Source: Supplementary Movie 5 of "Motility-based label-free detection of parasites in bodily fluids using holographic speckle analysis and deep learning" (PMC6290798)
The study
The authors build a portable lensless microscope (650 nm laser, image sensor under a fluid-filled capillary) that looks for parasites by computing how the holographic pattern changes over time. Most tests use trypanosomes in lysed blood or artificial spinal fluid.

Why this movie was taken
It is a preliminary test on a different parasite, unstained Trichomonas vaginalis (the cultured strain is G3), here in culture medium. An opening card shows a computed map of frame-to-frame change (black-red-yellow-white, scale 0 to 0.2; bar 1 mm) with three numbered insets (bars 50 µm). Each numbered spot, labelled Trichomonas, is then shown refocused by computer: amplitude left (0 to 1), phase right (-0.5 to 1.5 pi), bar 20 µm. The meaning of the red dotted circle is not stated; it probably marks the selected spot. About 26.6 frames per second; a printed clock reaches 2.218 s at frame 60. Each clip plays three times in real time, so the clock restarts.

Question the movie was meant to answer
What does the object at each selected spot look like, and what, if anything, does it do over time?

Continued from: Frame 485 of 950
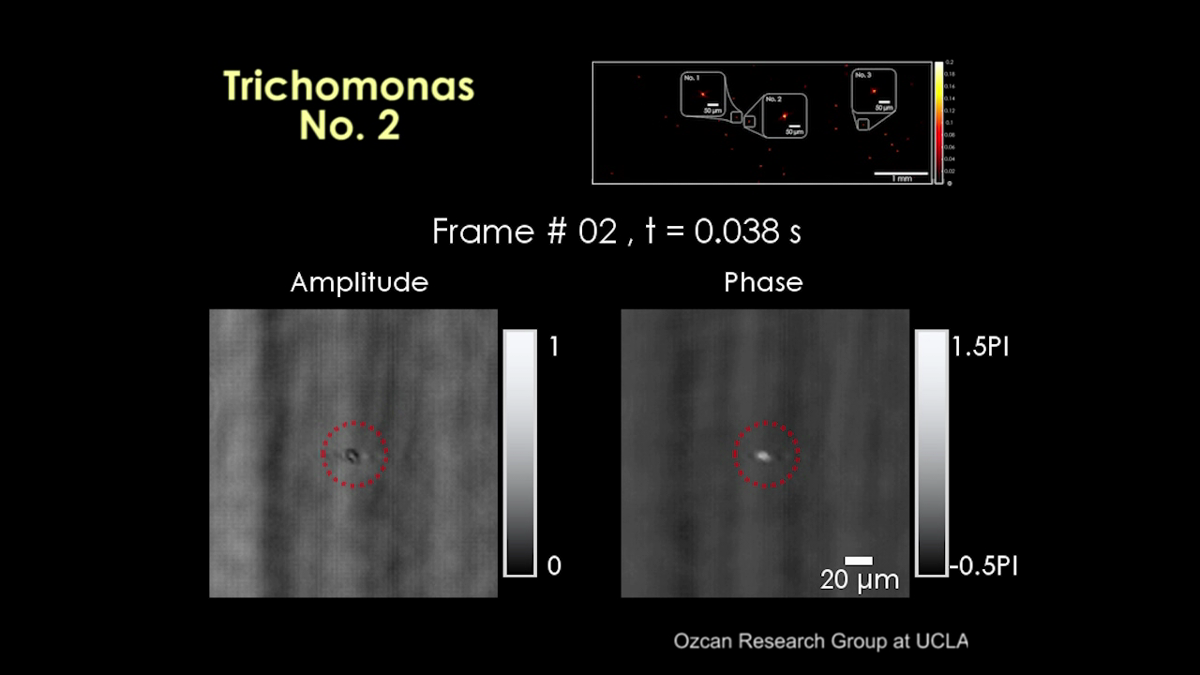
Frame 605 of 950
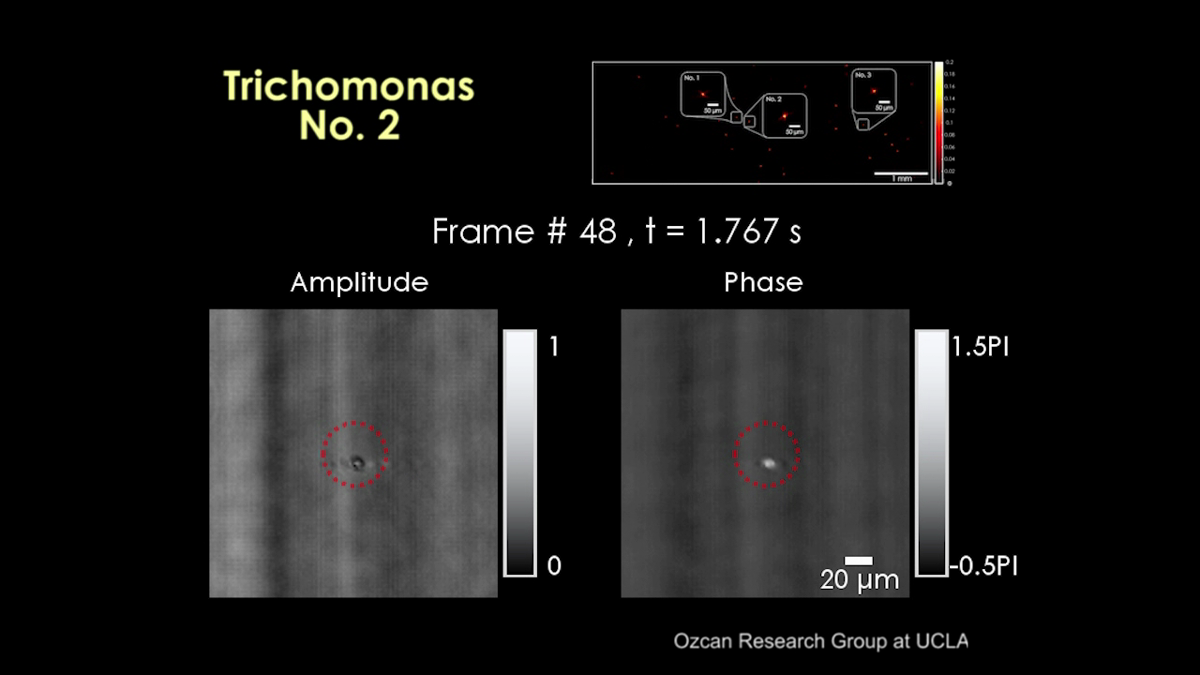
Trichomonas No. 2 lurches, then creeps, ending about 7 µm from its start after 1.77 s. Read by the printed clock, it first slides about 2.5 µm sideways by 0.25 s. It then jumps nearly 3 µm along the background stripes in 0.2 s, about 14 µm/s, and slips back by almost 1 µm by 0.55 s. After that it advances obliquely at only about 3 µm/s; its later return toward the start is replay.

The body turns with the lurch. Its long axis swings by roughly 10 to 15 degrees and swings back within about half a second, and the amplitude ring steepens at the same moment. A body this large should turn only a few degrees in that time by Brownian rotation, and a steady flow would not push it forward, pull it back and reverse its turn. A burst of flagellar beating is therefore the most likely cause, perhaps against brief contact with a surface, and such a burst may help explain the brighter map core.

The dense core stays oval throughout, becoming only slightly rounder after about 1.6 s, which could be mild tipping or a small change of depth. Gentle drift may add to the slow phase. No flagellum or beat is resolved.

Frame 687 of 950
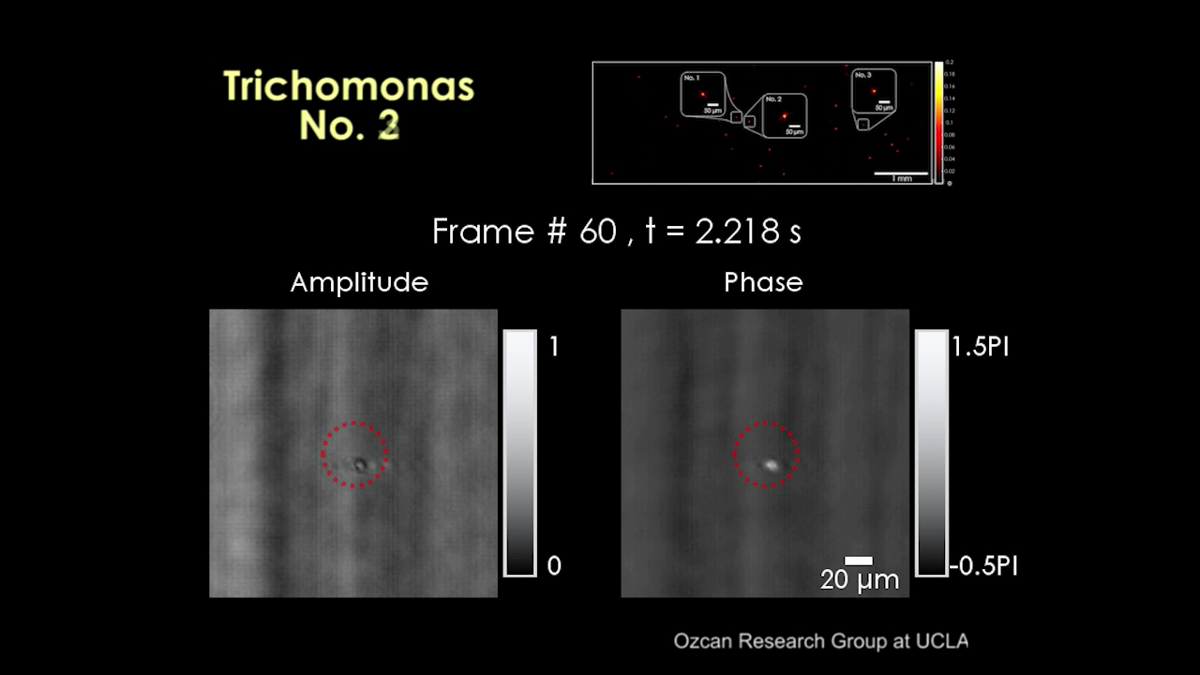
Trichomonas No. 2 slows almost to a stop and then moves off again near the end of its clip. By the printed clock it gains less than 1 µm between 1.77 and 2.0 s, then about 1.5 µm in the last 0.2 s, roughly 7 µm/s, holding its oblique heading. That makes about 9 µm, just under one body length, over the whole recording; the repeats add no new evidence.

The dense core remains a tilted oval, a little less elongated than at the start. It does not clearly round up and lengthen again, so this stretch shows little sign of the body turning end-on.

No. 1 and No. 2 end up displaced by similar distances in nearly the same direction, as they would if a gentle flow carried both. Their timing differs, though: No. 1 makes its fast stretch over about 0.6 s without slipping back, whereas No. 2 lurches and slips back within 0.55 s, and their moment-to-moment speeds are not clearly related. If both were recorded together, a shared drift may contribute, but the starts, pauses and recoil point to each cell's own flagella. No flagellar beat is resolved.

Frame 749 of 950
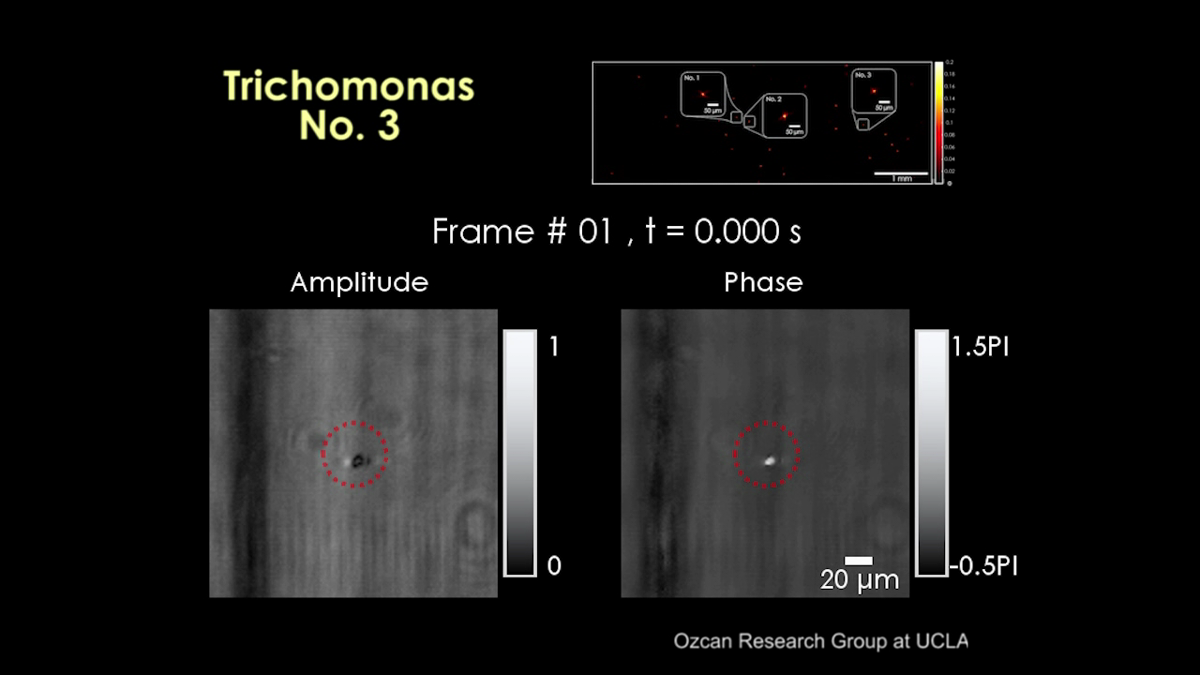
Trichomonas No. 3 is now in view as a third single compact body, so all three selected spots hold an object of about flagellate size. It is a different cell, about 2 mm from No. 2, so its changed appearance is not a transformation. Its dense phase core is slightly oval, roughly 8 by 6 µm, which suits a small or partly end-on *T. vaginalis*. The darker, uneven amplitude patch could reflect denser contents or cell orientation, though slightly different focus would also do it.

A bright mark and a smaller dark one flank the body. Because all the flagella arise at one end, diffraction or a tilted cell surface explains this pair better than flagella on both sides.

About 100 µm away lies a larger ringed pattern, probably something out of focus. If it is suspended, its drift could help reveal flow; if it is fixed to a surface, it only offers a positional reference. At time zero, No. 3's own motility cannot yet be judged.

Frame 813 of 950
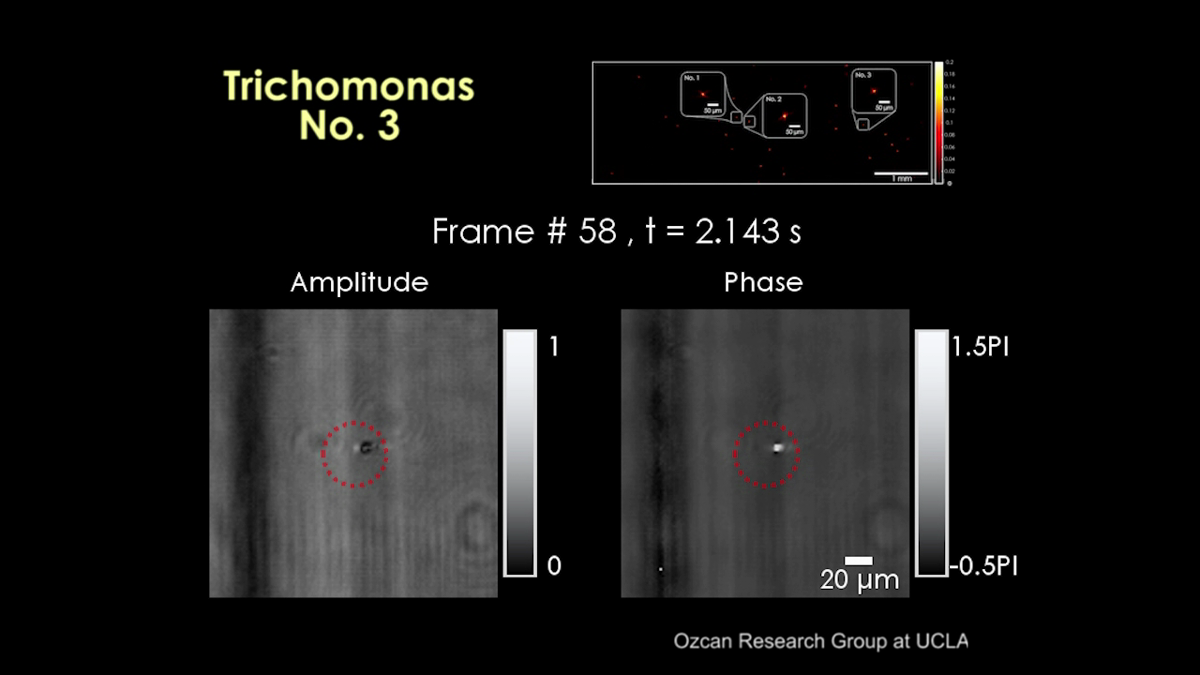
Trichomonas No. 3 also creeps, moving about 12 µm, a little over one body length, in 2.14 s. That is about 5.5 µm/s on an oblique, wavering path. The cell makes no long dart, but it slips back by nearly 1 µm at times, for example near 1.65 s, and the whole course is too far for Brownian jostling. The large ringed object nearby shifts by no more than about 1.5 µm, and roughly opposite to the cell, so a shift of the whole sample is not carrying it. If that object is suspended, it also argues against flow. The direction helps too: along the background stripes No. 3 goes the opposite way from Nos. 1 and 2, so one uniform flow cannot carry all three. Weak flagellar thrust would suit this slow progress.

The body rocks as it goes. In amplitude its oval outline stands more along the stripes at about 0.8, 1.2 and 2.0 s and leans back by roughly 15 to 20 degrees in between. Steady shear would turn a cell one way only, so this back-and-forth rocking probably comes from its flagella and undulating membrane. The phase core also switches between compact, oval and blocky. After about 1.2 s dark specks appear at its edge as its phase nears the limit of the scale, so phase wrapping probably makes some of the blocky shapes. No flagellum or beat is resolved.

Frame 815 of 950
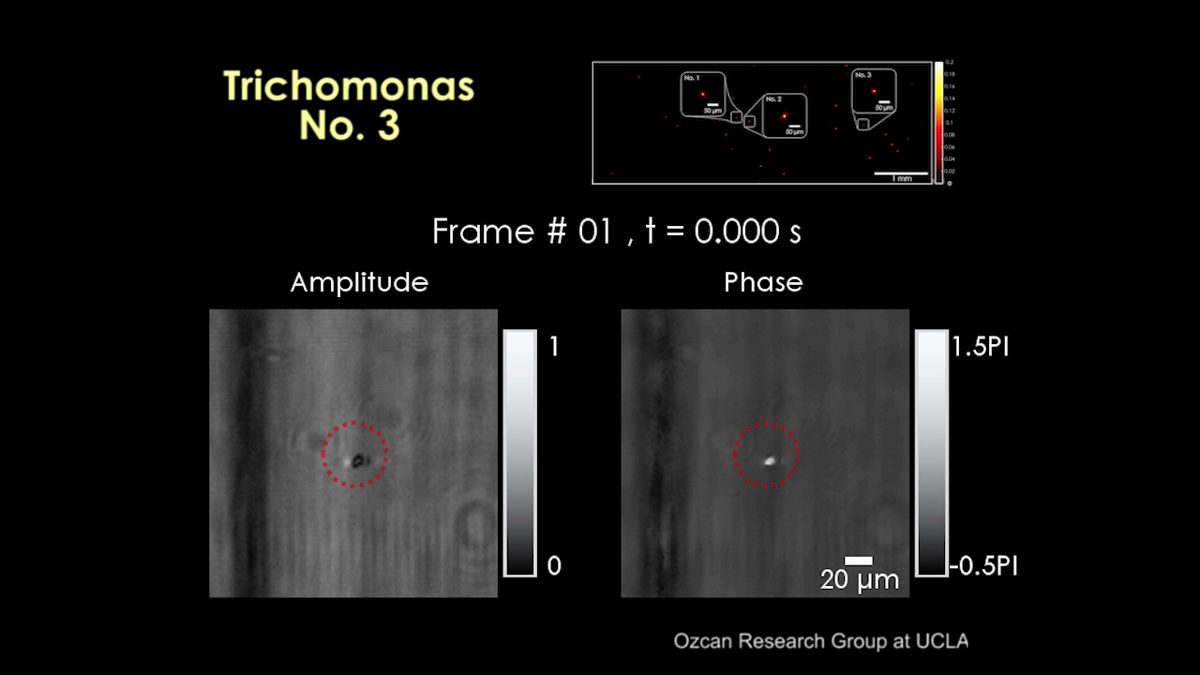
Trichomonas No. 3 has not darted back: the clock has reset to zero, so its jump of about 12 µm is the recording starting again and adds no new behaviour. The reset does put the start and near-end of the path side by side. The cell's net progress over 2.14 s is a little over one body length, while the ringed object nearby stays almost in place.

At the start the dense core is an oval leaning roughly toward the direction the cell will travel, as it would if weakly beating anterior flagella pulled it along its axis; at the end it is blockier. Rolling or tipping would do this, although two end points alone cannot tell a body that rocks from one that turns steadily in a slow drift.

The dark specks at the cell's edge are much weaker at time zero than at 2.14 s, when they reach the bottom of the phase scale. That fits phase wrapping as the cell presents a thicker profile, and it warns that the blockier outline is not all body shape.

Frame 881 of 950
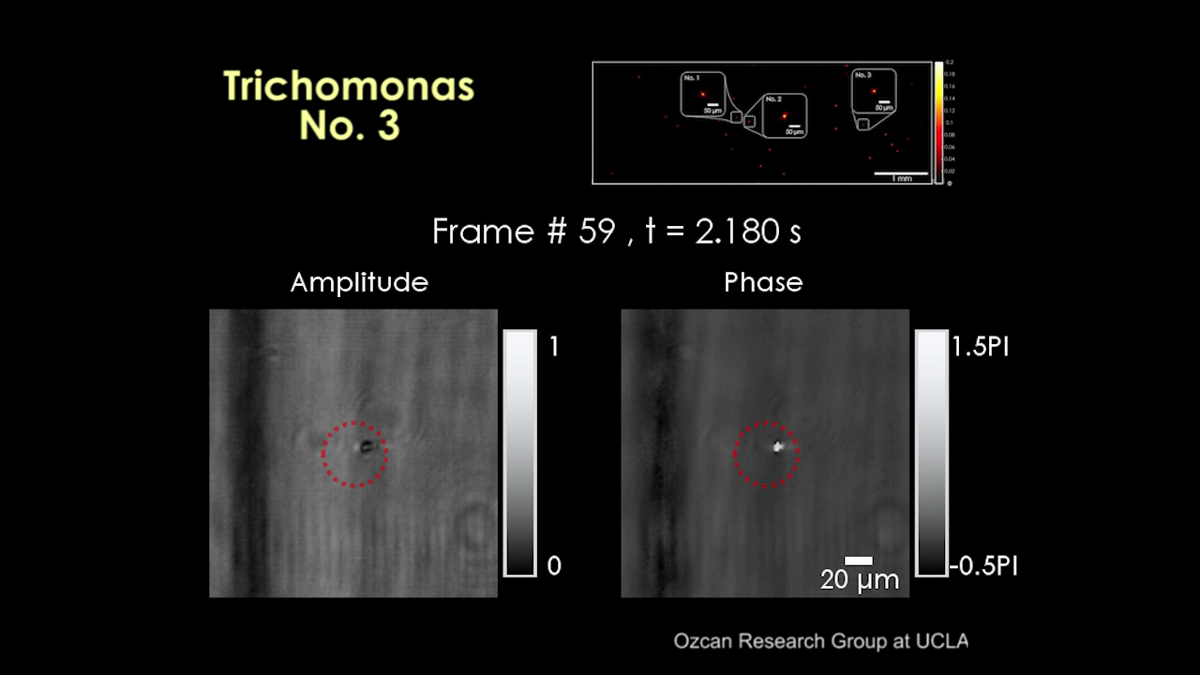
Trichomonas No. 3 repeats its slow creep in this replay, and following it step by step shows uneven progress. By the printed clock, the cell gains about 3 µm, mainly along the background stripes, in the first 0.7 s. It then heads more sideways until about 1 s and continues obliquely, adding about 9 µm by 2.18 s, with its last stretch again mainly along the stripes. It also slips back briefly, by about 1 µm, near 0.45, 1.65 and 2.0 s.

Changes in heading and small recoils suit uneven flagellar beating or brief surface contact better than steady drift. In other work, trichomonads alternate nearly straight swimming with abrupt turns (PMC8630684); these cells show at most a weak version of that. The large ringed object stays almost in place, so the whole sample is not shifting.

The dense core does not simply go from oval to blocky. It is compact at about 0.5 to 0.8 s, oval near 0.95 s, compact near 1.2 s and longer again at about 1.65 to 1.9 s, while the amplitude outline rocks back and forth by up to about 20 degrees. The ovoid body is probably rocking or rolling, although a depth change or phase wrapping could add to it. No flagellum or beat is resolved.

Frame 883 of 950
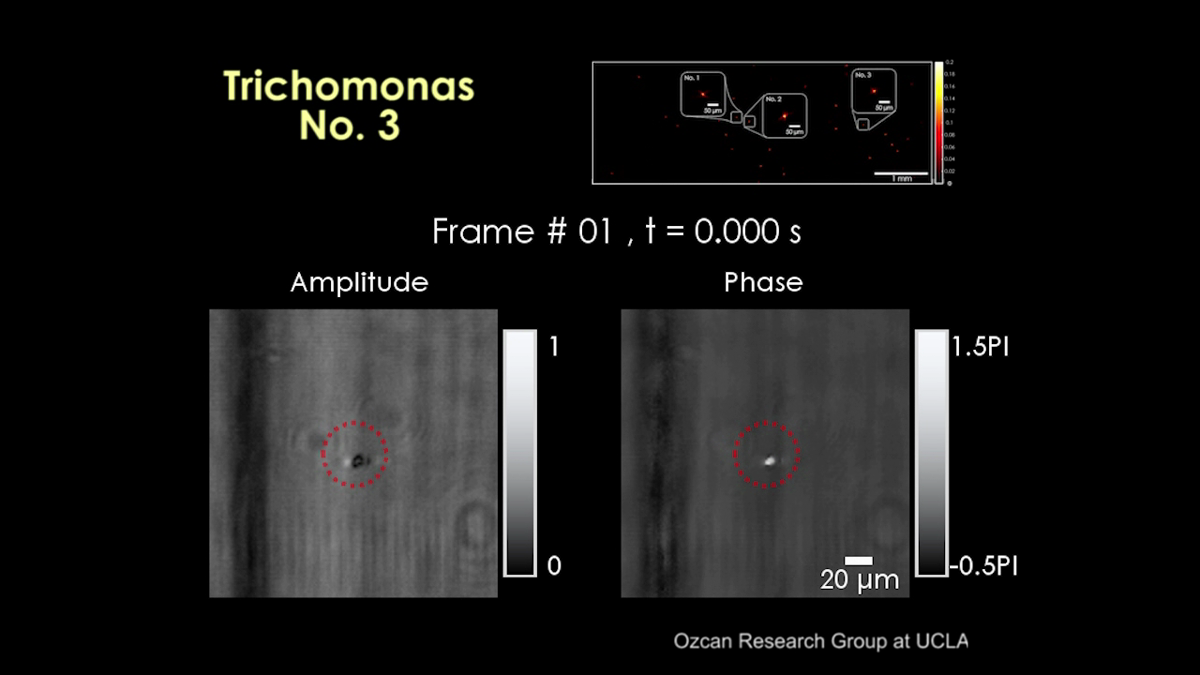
Trichomonas No. 3 has not swum back: its clock has reset from 2.180 s to zero, so this jump is another replay and gives no new evidence of motility. Comparing the two ends, the cell's net progress is about 12 µm in 2.18 s, a little over one body length at roughly 5 to 6 µm/s, while the ringed object nearby keeps its place.

One detail helps interpret the body. The dense core is a tilted oval at the start and blocky at the end, as it might be if the ovoid cell had rolled or tipped, yet the bright amplitude mark sits on the same side of it both times. A tuft of anterior flagella would probably change position as the cell turned, so a fixed side favours diffraction or slanted illumination, though a roll about the long axis could leave the front facing the same way. The flagella that presumably drive the cell remain unresolved.

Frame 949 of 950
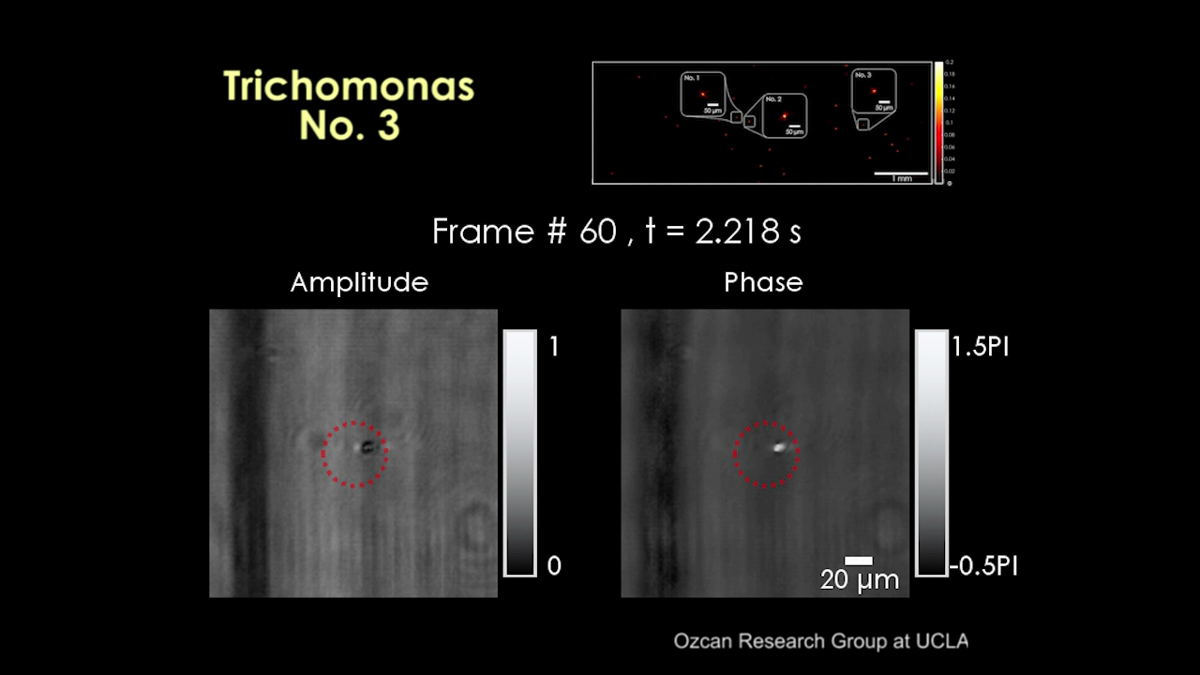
Trichomonas No. 3 ends its recording still creeping, with its body again an elongated oval. This last replay adds no independent evidence, but it reaches 2.218 s with net progress of about 12 µm, a little over one body length at 5 to 6 µm/s. The cell covers about 4 µm by 0.75 s and 8 µm afterwards, so its average pace changes little. Its heading wavers, more sideways between about 1.47 and 1.81 s, then along the stripes.

The elongated outline comes and goes more than once. The dense core starts as a tilted oval, is compact around 0.5 to 0.8 s, lengthens near 0.95 s, is compact again near 1.2 s, and then alternates between longer and blocky until the end. Because the amplitude image, where wrapping cannot occur, rocks back and forth over the same period, an ovoid body rocking or rolling is more likely than a lasting change of shape.

All three cells therefore move slowly and unevenly, as weakly swimming flagellates would. Nos. 2 and 3 also slip back and rock, and No. 3 heads differently from the other two, which a single steady flow would not produce. Flagella stay unresolved, and some slow drift may still contribute.

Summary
*Trichomonas vaginalis* is a flagellate that normally swims with four free anterior flagella and a recurrent flagellum along an undulating membrane, all driven by ATP-powered dynein. Here the opening activity map shows a couple of dozen scattered spots. The three that were refocused each hold one compact, dense body, roughly 8 to 10 µm across, fitting a single parasite.

Over 2.2 s on the printed clock, each body travels about one body length, at 4 to 6 µm/s on average but unevenly:
- No. 1 covers about 10 µm. It runs mainly sideways at about 8 µm/s until 0.75 s, then turns and slows to about 4 µm/s.
- No. 2 covers about 9 µm. It slides, lurches at about 14 µm/s and slips back by 0.55 s while its long axis swings and returns, then creeps at about 3 µm/s. It stays oval throughout.
- No. 3 covers about 12 µm on a wavering path with small recoils. Its outline rocks back and forth by up to about 20 degrees.

Weak, uneven flagellar beating with body rocking probably explains this. Returns to the start are replays.

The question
The movie answers this partly. What each object looks like is fairly clear: a single compact body of flagellate size, with a strong phase shift and a dark or ringed amplitude image (No. 1, frame 217; No. 2, frame 485; No. 3, frame 749). What it does is also visible, though coarsely: each moves about one body length (No. 1, frames 217 to 421; No. 2, 485 to 687; No. 3, 749 to 949), too far for Brownian jostling. The lurch of No. 2, the rocking of No. 3 and the different heading of No. 3 are hard to explain by one steady flow, but Nos. 1 and 2 end up displaced in nearly the same direction, so shared drift may contribute. There is no killed-cell control. The movie resolves no flagellum, undulating membrane or beat, so species identity rests on the authors' label and culture.

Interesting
1. These cells are slower than those in the authors' companion recording in buffered saline, where three cells covered about 15, 26 and 33 µm in the same time with clear turns. The medium's viscosity, cooling, oxygen stress, surface contact or choice of cells could explain it. I am confident of the slowness in these clips, not of the cause. Tracking many cells in both fluids at one temperature, with killed cells and beads as flow controls, would test this.

2. No. 2 swings and recovers within about half a second, and No. 3 rocks several times in 2 s. Steady shear would turn a body one way, so this is the best sign here of living flagella. My confidence is moderate, because the body spans few coarse pixels and phase wrapping reshapes the phase cores of Nos. 1 and 3. High-speed, higher-resolution imaging with labelled flagella would link body turns to strokes.

3. No. 2 has the brightest map core but the weakest phase shift of the three, and it is neither the largest nor the farthest travelled. Size or density is therefore a poor explanation. Its early lurch, or beating too fast to resolve, may count for more. I am unsure, because depth also matters and the map may cover a different period. Comparing map brightness with measured beat frequency and depth would test it.

